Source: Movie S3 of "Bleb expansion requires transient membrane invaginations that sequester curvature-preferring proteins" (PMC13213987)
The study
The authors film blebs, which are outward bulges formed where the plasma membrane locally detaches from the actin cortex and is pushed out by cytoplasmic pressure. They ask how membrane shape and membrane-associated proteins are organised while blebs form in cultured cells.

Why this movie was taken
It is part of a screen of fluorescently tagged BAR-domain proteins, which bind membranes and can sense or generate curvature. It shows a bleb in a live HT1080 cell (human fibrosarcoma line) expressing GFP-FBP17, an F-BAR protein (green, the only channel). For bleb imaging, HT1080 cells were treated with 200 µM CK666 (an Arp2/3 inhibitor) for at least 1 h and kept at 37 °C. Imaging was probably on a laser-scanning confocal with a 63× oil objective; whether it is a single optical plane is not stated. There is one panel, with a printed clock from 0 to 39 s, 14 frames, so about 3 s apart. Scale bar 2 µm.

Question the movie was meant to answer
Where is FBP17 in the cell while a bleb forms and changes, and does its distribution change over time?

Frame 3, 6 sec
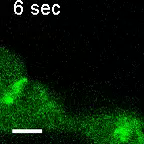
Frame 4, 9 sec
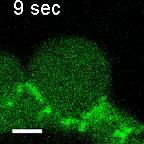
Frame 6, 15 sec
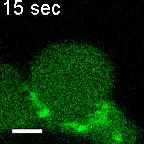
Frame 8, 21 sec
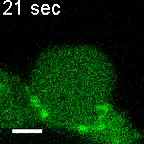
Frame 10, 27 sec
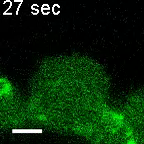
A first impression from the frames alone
The strongest basal FBP17 passes to the newest bleb at each eruption. Seen: the band beside the first bleb largely disperses in the interval when the central bleb erupts and gains an arc (frames 3–4). The central base loses nearly all its marks between frames 9 and 10, as the third bulge grows and gains a band. Inference: bases may compete for a limited FBP17 pool, or eruption may change tension or pressure along the edge so that old folds flatten. The notes treat each loss locally, but two handovers suggest coupling between neighbouring blebs. Independent ageing of each base could also produce this timing.

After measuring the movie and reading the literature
Bleb-base marks fade as neighbouring blebs swell
In both eruptions of this one movie a neighbouring bulge's base lost FBP17 as a new bulge swelled, but the old bulge was shrinking too, and in another movie an older base stayed brighter than the newest, so a link between bulges is untested.

The deciding tests (following FBP17 molecules, triggering a neighbouring bleb, many eruptions in volumes) cannot be run on these files. What follows separates timing, which is seen, from cause, which is not.

FBP17 marks membrane folds at a bleb's base. In this movie, loss at an older base coincides with gain at a newer one in 2 of 2 eruptions. Between 6 and 9 s the first band falls about eightfold as the central arc forms; between 24 and 27 s the remaining central marks nearly vanish as the right-hand region more than doubles. Drift, bleaching and saturation do not explain this; a small focus change at the second step is possible.

A clean handover is not shown. Pooling its arms, the newest base is the strongest after each eruption. But the right-hand patch brightened before the central eruption, the central base had lost about 60% before the second step, and a left-edge patch lit up with the third band. The third band also lies beside the central base's right flank.

Of five other movies, one (S4) has a clear similar event. Its old base is flat for 5-7 s, then falls near the new bleb's expansion and before the new base gains FBP17 at 9 s; membrane dye fades there too, and spots move. That weighs against molecules being drawn away and leaves mechanical coupling open. S10 is mixed: 11 of 20 adjacent comparisons fall at eruption steps, some averages lean towards coupling and others against, and step correlations are near zero. At 180 s its newest, middle base (6990) is weaker than the older upper one (14278). S5 and S6 fade without a comparable new eruption in view, although S5 gains small new spots in a spreading lobe.

A limited pool fits poorly: cytosolic signal does not dip as the arc forms. Rapid FRAP recovery shows exchange but does not alone exclude a finite pool.

The simplest account is that a base dims with its own bleb's retraction, as the source paper reports and averages in Fig. S2K. Here the first bleb starts sinking in the interval its band disperses, and central retraction speeds up at the second step. Because retraction and neighbour eruption coincide, this movie cannot separate them. The abrupt drops in S3 and the plateau in S4 count against simple ageing.

The nearest opened paper is the source itself; Fig. 2A shows this cell but not the 24-27 s step. What remains beyond it is a possible timing link between neighbouring bases, in three eruptions from two movies, not a rule and with no tested cause.

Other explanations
1) Limited FBP17 pool (about 0.05). For: in S4, old and new levels give r = -0.98 after onset, but both are trends; step changes give r = -0.52. Against: S3 cytosolic signal does not fall as the arc forms (68.5 to 68.3) and in-plane excess is not conserved (27,640, 31,480, 12,883 in frames 3, 4, 9); in S4 gain (66k) exceeds loss (40k) and loss (fit 5.5 s, near-equal 5-7 s) precedes FBP17 gain (9 s). The paper's FRAP shows about half recovery in 3 s: fast exchange, which by itself does not exclude a finite pool.
2) New bleb's expansion mechanically flattens the neighbour's folds (about 0.15). For: abrupt S3 drops (2 of 2); S4 timing, with CellMask at the old site falling 215 to 164; in S10 the middle segment falls 3172 and 5211 as the upper bleb grows at 40-50 s, and the lower falls 2201 at 110 s. Against: those S10 bases were already shrinking or past peak; S10 step correlations are near zero; S4 spots shift left and some leave the region.
3) Focus, geometry or out-of-plane motion as main cause (about 0.1). For: one plane, cropped blebs, rim dip, third band beside central flank. Against: other marks stay sharp in the same frames.

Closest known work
Nearest: PMC13213987 (source, opened): same rise and dispersal of FBP17 per bleb, dispersal tied to retraction, fast exchange. Left as new: only the possible timing link between neighbouring bases, which is untested.
PMC5762918 (passages opened): FBP17/F-BAR travelling waves in immune cells, disrupted by osmotic shock or surfactant; same protein and mechanical sensitivity, but cortical waves, not bleb bases.
PMC6925243 (passages opened): tension signalling through c-Abl inhibits FBP17 membrane bending at caveolar rosettes; makes flattening plausible, not in blebs.
PMC3989058 (passages opened): pressure and cortical tension drive bleb growth, new cortex drives retraction; no FBP17 handover.
Abstract only: PMC4900667 (tension as long-range inhibitor of secondary fronts); PMC4632591 (bleb retraction model).

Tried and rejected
Drift, bleaching and saturation as cause. Conservation of in-plane excess: failed. Threshold choice: losses persist at cytosol+25, +40 and +60. S10 level correlations -0.21, -0.29, 0.02 and step correlations -0.04, -0.14, 0.16. S10 eruption-aligned means: middle at upper eruptions -929 against +324 at other steps, and lower at upper -693 against +524 (these lean towards coupling); upper at middle +544 against -640, and lower at middle +2723 against -451 (these lean against). Segments are coarse, blebs cross their borders and one eruption can count twice, so neither direction is established. At 110-120 s three S10 segments are bright, but they belong to two blebs, so this was not counted as three bases. S4 r = -0.98 not used as proof. S7 crop holds a single base.

